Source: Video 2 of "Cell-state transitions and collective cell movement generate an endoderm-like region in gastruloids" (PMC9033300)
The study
The authors grow 3D aggregates of mouse embryonic stem cells (gastruloids) in Activin and FGF, give some of them a pulse of the Wnt agonist Chiron (Chi), and follow aggregate shape, gene expression and cell movement over the following days.

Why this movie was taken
It compares many aggregates from a 96-well plate at once, with and without the pulse. Each aggregate is a mosaic made from 100 unlabelled E14 cells and 20 T-Bra-GFP cells, whose GFP reports the transcription factor T-Brachyury. Each tile is one well. Magenta box, left (8 columns by 8 rows, one tile black at the start): Chi given from 48 to 72 h. Blue box, right (4 columns by 8 rows): control, no Chi. The caption says epifluorescence; the greyscale tiles seem to combine transmitted light with the GFP signal, but this is not stated. The printed clock runs from 72.0 to 103.7 h after formation (caption: 72 to 100 h). Scale bar 600 µm.

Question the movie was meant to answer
How do aggregate shape and the level and distribution of T-Bra signal behave over time in pulsed and control aggregates, and how much do individual aggregates vary?

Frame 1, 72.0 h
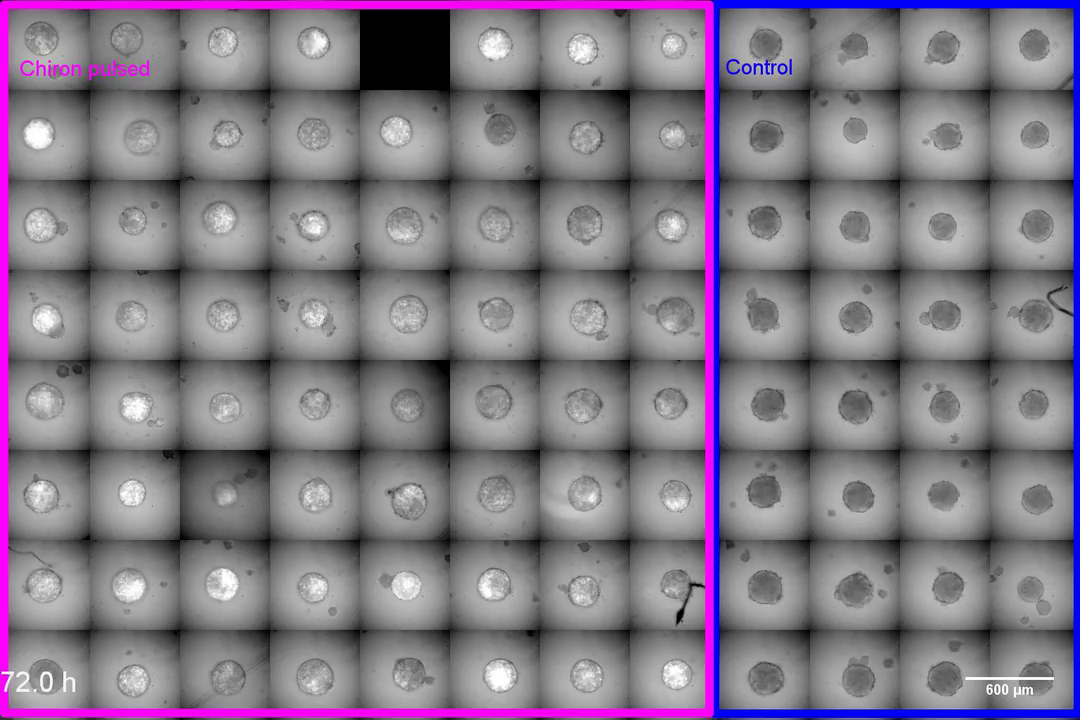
Each gastruloid is a ball of mouse embryonic stem cells with no imposed axis, and the experiment asks whether it can break its own symmetry. Chiron inhibits GSK3, so β-catenin escapes degradation and, with TCF/LEF factors, switches on Wnt targets such as T-Brachyury, the primitive-streak and early mesoderm gene. In other gastruloid work, T starts out broad, then gathers at one pole, which becomes the posterior end of an elongating aggregate. Activin and FGF can also promote T, so the control wells test what cells do without the Wnt pulse.

At 72 h the pulse is just ending, and the two groups already differ in gene expression but hardly in shape. Nearly all are compact, round spheroids, roughly 200-250 µm across. Most pulsed aggregates carry T-Bra-GFP as speckles spread through the ball, as expected if only about one founder cell in six could report, while controls stay dark, with no detectable T. A few pulsed aggregates have patchier or lopsided signal, but no consistent pole exists. Their levels range from very bright to barely above control, perhaps because reporter-cell number, response timing or Wnt response differs between wells; uneven illumination adds some of this spread.

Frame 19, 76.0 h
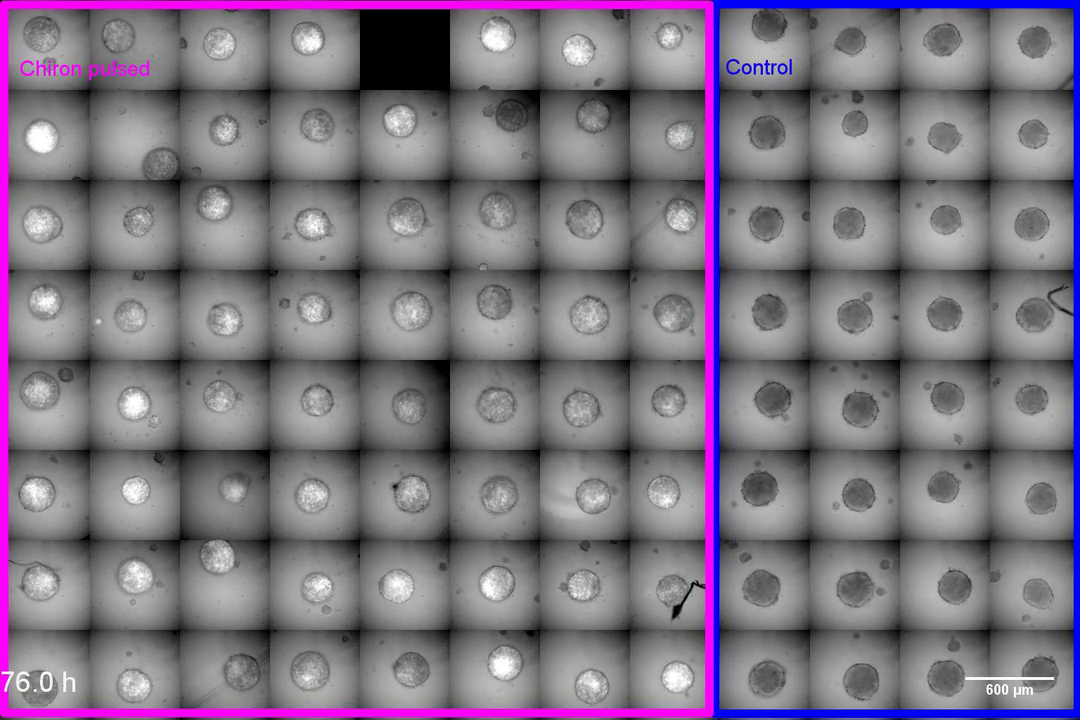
Four hours after the pulse ended, the pulsed aggregates keep and probably still build up T-Bra-GFP, and none has clearly broken symmetry. Their brightness holds while unlabelled-looking controls darken as they grow, from about 225 to 240 µm across, so the reporter signal is rising relative to controls in most wells. Endogenous Wnt and FGF may now sustain T, or GFP may simply be accumulating and outlasting its transcription; this movie cannot separate the two. Most aggregates remain round, with reporter cells scattered and no consistent pole. The well-to-well ranking of brightness is largely kept, so it is probably a lasting property of each aggregate, although those displaced toward a well edge look dimmer partly from uneven illumination.

Controls stay without detectable T, so Activin and FGF alone have not yet visibly switched it on. The tissue is nonetheless active: some controls take in small clumps touching their surface, which become shoulders and then disappear into a rounder outline over roughly two hours. Such rounding fits cohesive, fluid-like tissue minimising its surface, probably through E-cadherin adhesion and cortical tension.

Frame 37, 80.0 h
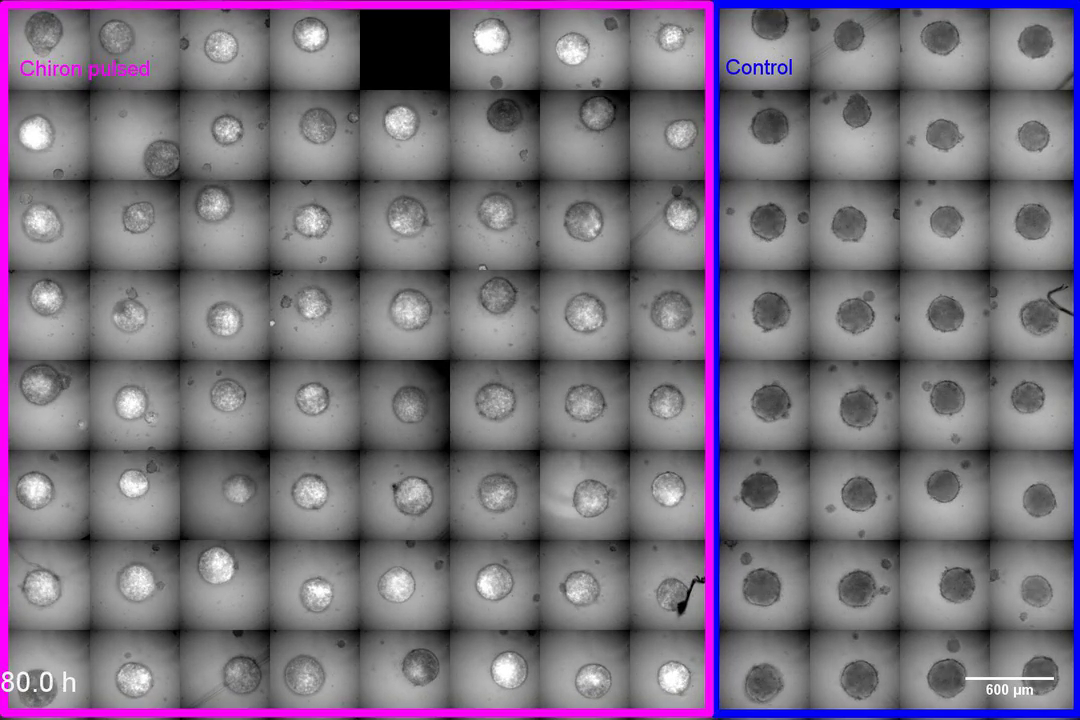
Eight hours after the pulse, T-Brachyury remains on across most pulsed aggregates and its reporter is probably still accumulating, yet they have not built an axis. Their brightness holds steady while controls, now about 250 µm across, let less light through, so the T-Bra-GFP signal keeps rising relative to controls in most wells. Most pulsed aggregates stay round with reporter cells spread through the ball. In a few, the T-Bra-GFP cells now look patchier, with a brighter group on one side. That could be early sorting of T-positive cells, unequal loss of signal, or the aggregate rolling to show another face, so I would not yet call it polarity. The bright-to-dim ranking between wells largely persists.

Controls remain round, with no detectable T, so Activin and FGF still have not visibly substituted for Wnt. One small control picks up a neighbouring clump, which broadens into a cap and leaves the aggregate teardrop-shaped by 80 h. Other clumps sit beside or against their aggregates for hours without merging, perhaps because they are dying or poorly adhesive. Shoulders like this come from fusion, not elongation.

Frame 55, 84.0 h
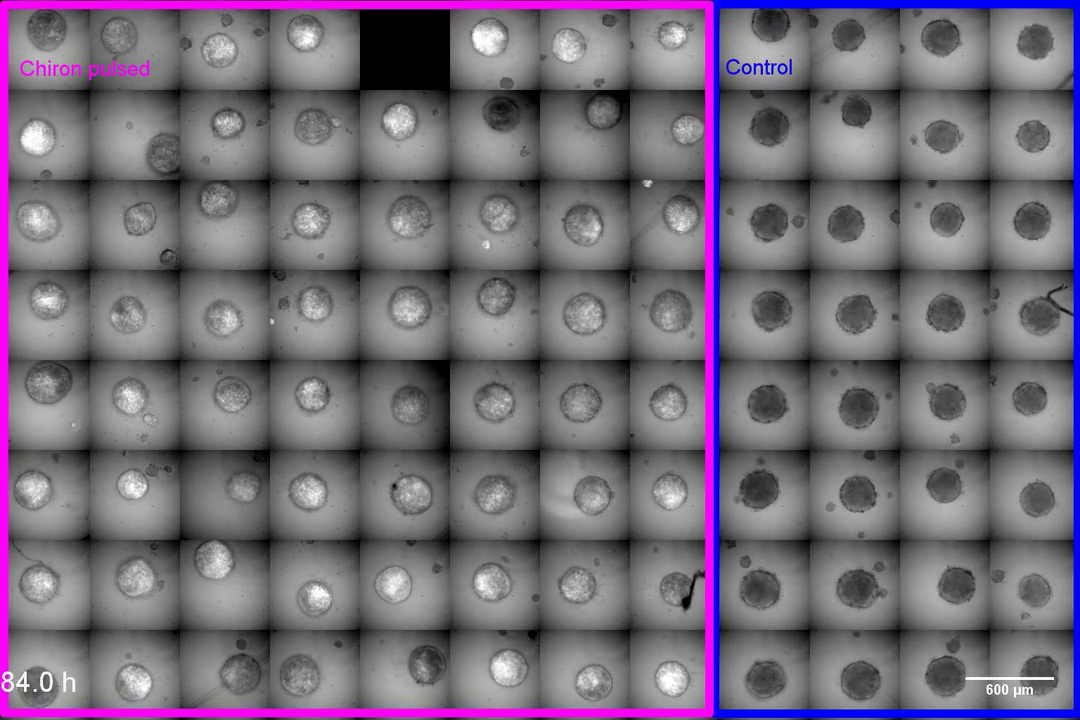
Twelve hours after the pulse, the pulsed aggregates still express T-Brachyury broadly, and most look dimmer, but this is not yet evidence that T is being lost. The controls darken by nearly as much over the same four hours, and the fields themselves dim slightly. Both groups are growing, so thicker tissue probably passes less light. Measured against controls, T-Bra-GFP has stopped rising and roughly levelled off, with some wells down and others up. That could mean the Chiron response is ending while long-lived GFP lags behind; division and scattering may also dilute the signal. A few aggregates show patchy or one-sided signal, but most remain round with scattered reporter cells, so there is still no shared sign of an axis.

Fusion continues in both groups. One control absorbs a touching clump through a shoulder that flattens over about three to four hours; another has a clump reach its surface and stay attached. The earlier teardrop control has rounded up, and several pulsed aggregates have also smoothed away attached clumps. Pulsed tissue therefore still behaves as a cohesive, fluid-like mass. Controls show no detectable T.

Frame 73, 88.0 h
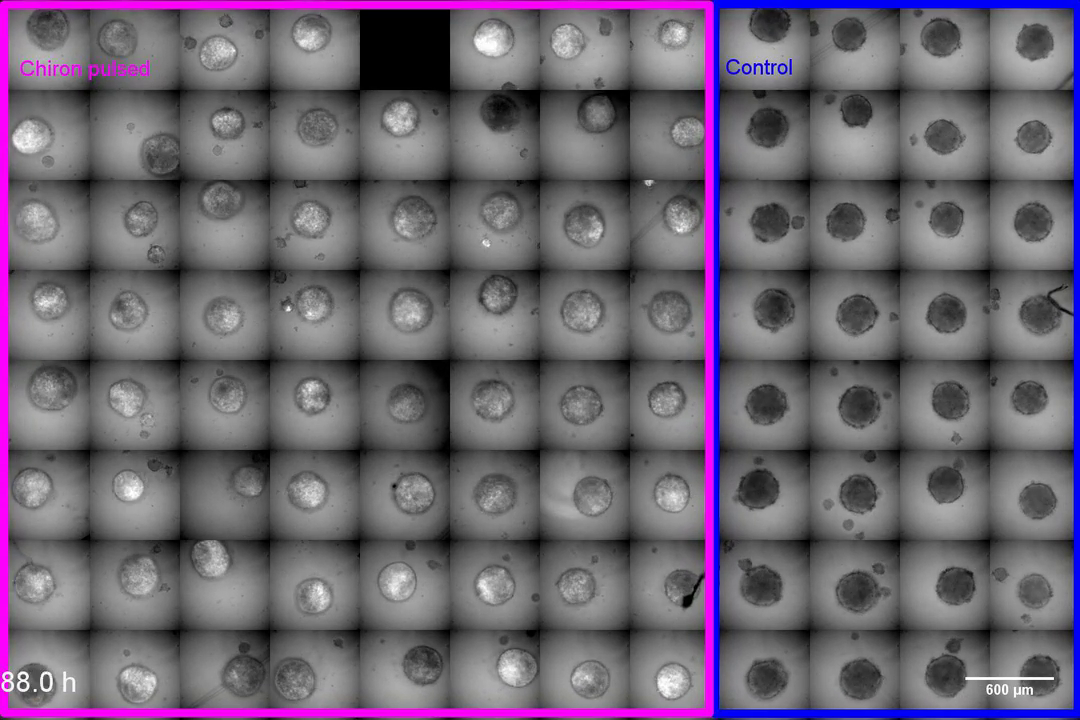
Sixteen hours after the pulse, the pulsed aggregates still hold T-Brachyury but have not built an axis. Most of their further dimming is matched by controls, which also grow and darken, but about half of the pulsed wells lose a little more brightness than that while others stay bright. T-Bra-GFP may therefore be starting to fall at different rates in different wells, as expected if the Wnt response fades in some aggregates and T sustains itself better in others; GFP stability and tissue thickness blur the timing. In several, signal is patchier or stronger on one side, but the bright regions are broad, and most outlines remain round. Early sorting or local loss of T is possible; rolling could look the same.

Controls still show no detectable T and remain round. One absorbs an attached clump, which flattens to a shoulder and merges within about two hours, while another gains a clump at its surface. Their tissue can therefore still fuse and round up without visible T, so this fluid-like behaviour does not depend on the Wnt pulse.

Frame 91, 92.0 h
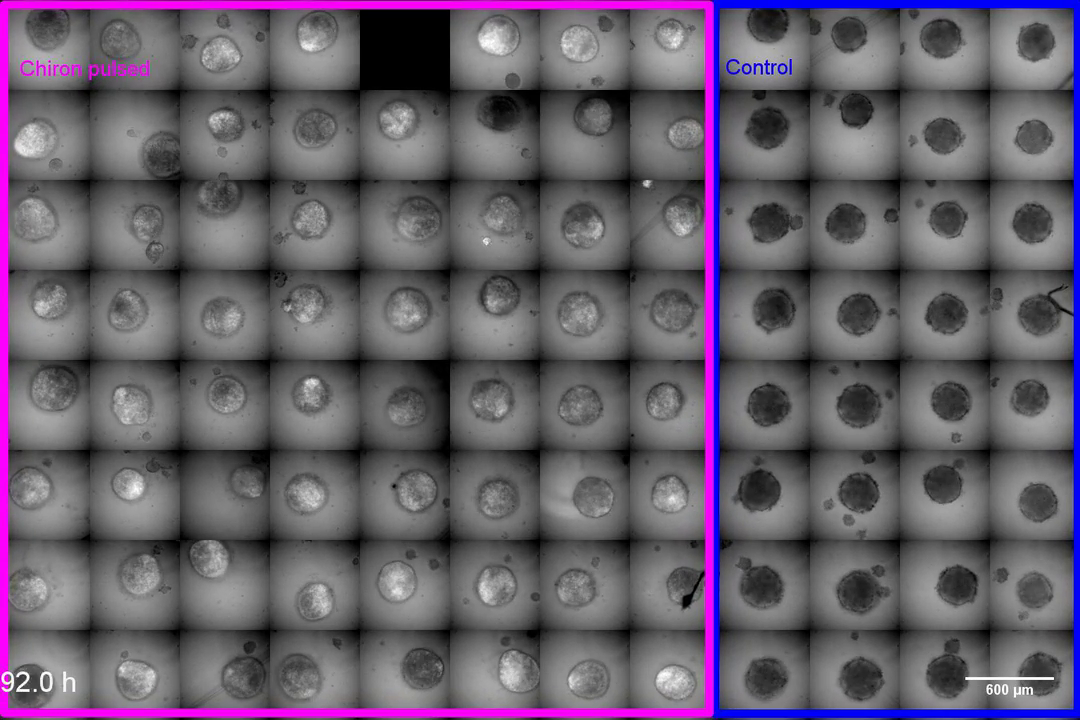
Twenty hours after the pulse, some pulsed gastruloids are beginning to lose their spherical shape. Several have become mildly oval or bulge on one side, mostly without an obvious clump fusing there, though one owes part of its angular outline to a clump it takes in at about 91 h. Most others are still round. The change is gradual and modest, so it could be the first step toward an axis, though a rolling aggregate could show a similar change. Cell rearrangement or local differences in adhesion and tension probably drive it; individual cells cannot be followed here.

T-Bra-GFP is also becoming localised in the earliest aggregates. In at least two, scattered signal has resolved into a compact patch near one edge, and a few others hold a broad bright side. Loss of T elsewhere and sorting of T-positive cells both remain possible. In about half the wells the signal falls slightly more than control darkening would explain. No sharp pole is yet shared across wells.

Controls stay round, with no detectable T. Some keep clumps touching their surface that do not merge in these four hours, so their small shoulders reflect attachment rather than elongation. The emerging shape change is therefore mainly in Wnt-pulsed tissue.

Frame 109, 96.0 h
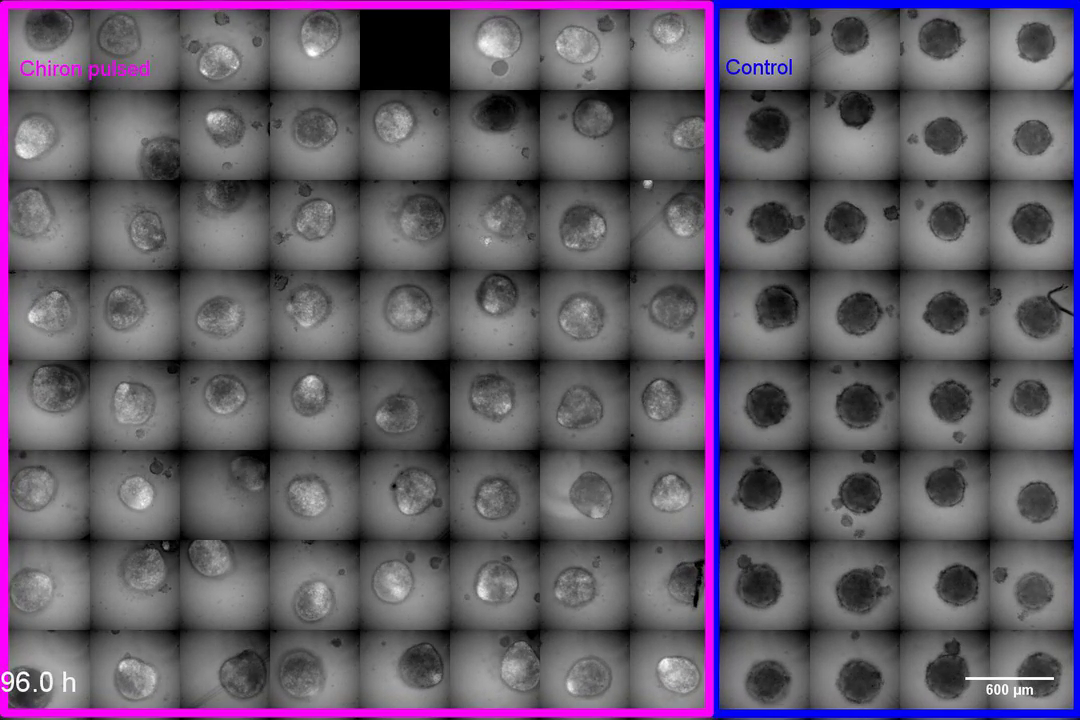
Twenty-four hours after the pulse, a subset of pulsed gastruloids is now breaking symmetry, in both shape and T-Brachyury distribution. More have become ovoid, teardrop-shaped or blunt-cornered: about one in six is now clearly longer than wide, up from about one in ten at 92 h, with no fusing clump to explain most of them. In many, T-Bra-GFP is now strongest in a patch near one edge, sometimes at the narrower or bulging end, while the centre of nearly every pulsed aggregate has lost more brightness than controls have. Similar change in many wells makes rolling alone a weaker explanation.

A local patch could form if T-positive cells sort together, probably through differences in adhesion or motility, or if T persists at one end while fading elsewhere. Both may contribute; the dimming centre fits either. In other gastruloid work, T localises to one end, which leads the elongation (PMC5702072).

Timing varies: many pulsed aggregates remain nearly round with diffuse signal. Controls stay round and without detectable T, even where clumps adhere, so in this experiment polarisation accompanies the Wnt pulse.

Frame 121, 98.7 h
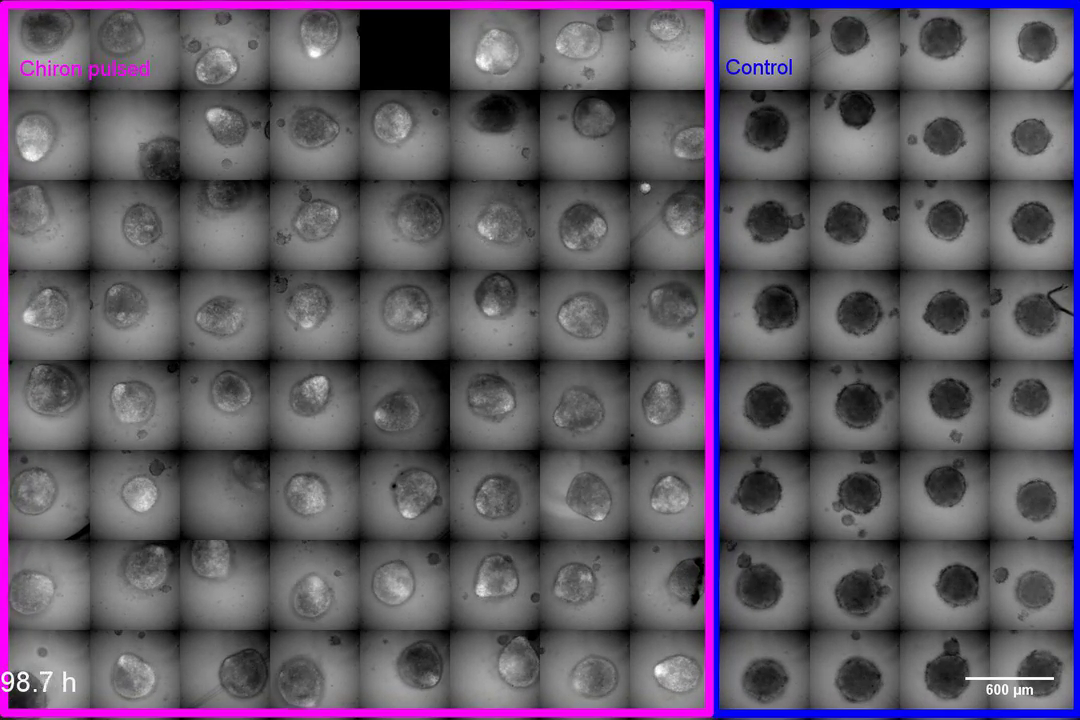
The pulsed gastruloids are consolidating their axis: in several, the T-Brachyury patch and the narrowing end now coincide. Aggregates that already had a T-Bra-GFP patch near one edge mostly keep it at that end through these 2.7 h, while the tissue there tapers into a blunt tip or the whole body becomes more oval. This persistence further weakens rolling as the main explanation.

Attached clumps earlier flattened away within about two to four hours, so tips that hold or sharpen probably need something opposing surface rounding. Cells may be intercalating or migrating directionally, or the T-positive pole may differ in adhesion and tension; none of these can be resolved here. Pulsed tissue can still fuse: one round, bright aggregate meets a clump without detectable T, which sinks into its surface as a dark cap. That is a bump made by fusion, and its lack of T separates it from the T-positive tips.

The coupling is still imperfect. Some pulsed aggregates are oval with diffuse signal, some have a patch but little taper, and others remain nearly round. Controls stay round without detectable T, and their clumps stay attached without producing a taper.

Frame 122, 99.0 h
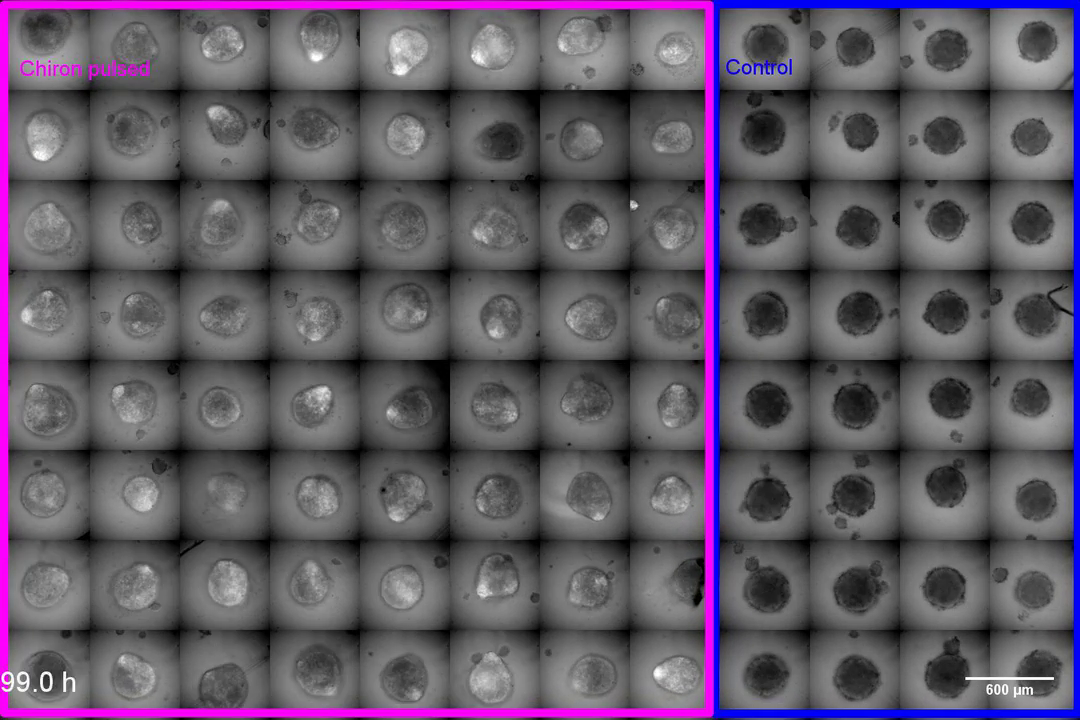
The gastruloids made no resolvable developmental step in these 20 minutes. Most pulsed aggregates and about a dozen controls are abruptly displaced, many toward the centre of their wells and some by 100-200 µm, and a blank well gains an aggregate. This is far too abrupt and widespread for cell movement, so the imaging fields were probably re-aligned.

The jump does improve the census of polarity. The aggregate that appears in the blank well has strong T-Brachyury at one narrow end, and another, previously cut off and dark at its well edge, proves to have a T-Bra-GFP cap on its tapered end. Others that come into better view are round or oval with diffuse signal, and a few stay dim even when centred, so variation in T level is partly real. By this census roughly a quarter of the pulsed aggregates are clearly longer than wide, and essentially none of the controls.

Most aggregates that already had a patch keep it on the same side, consistent with a stable domain, though some may have turned, so small shape changes here are unreliable. Controls remain round without detectable T.

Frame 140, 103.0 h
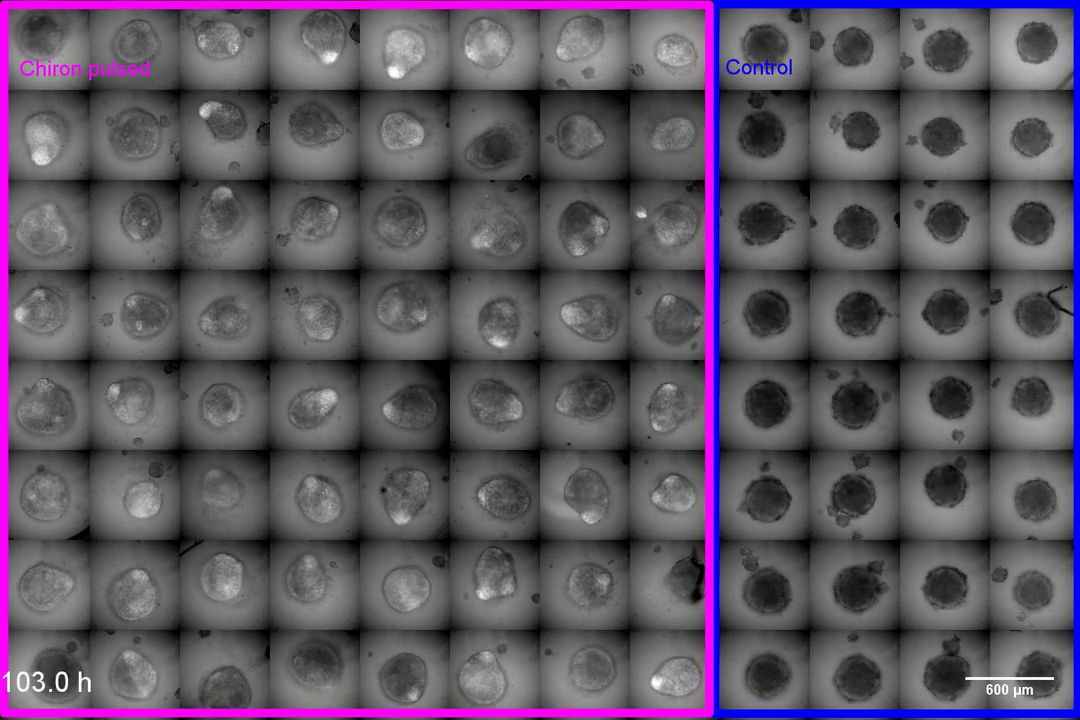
The Wnt-pulsed gastruloids that already had a T-Brachyury pole are now starting to elongate along that axis. Over four gradual hours several ovoid bodies lengthen, raising the share that are clearly longer than wide from about a quarter to two fifths, while controls stay circular. T-Bra-GFP tightens into a compact cap at the narrow end; in a few, the cap pushes out as a blunt knob with a slight neck behind it. Most of these tips form without a fusing clump, so the tissue is shaping itself, probably by rearrangement of cells near the pole, with differences in adhesion or tension keeping the T-positive domain distinct. In two, a small clump flattens into the flank beside the tip, so fusion may contribute to the contour there. Known gastruloid behaviour suggests the capped end is the future posterior.

Progress is uneven. Some aggregates stay round with diffuse signal, and a few lose an earlier taper or edge patch, through rolling or real regression.

Controls stay round without detectable T; one draws an attached clump into a pointed shoulder, which is again fusion. Across the plate, then, T polarisation and elongation appear only after the pulse, but their timing and extent differ widely between aggregates.

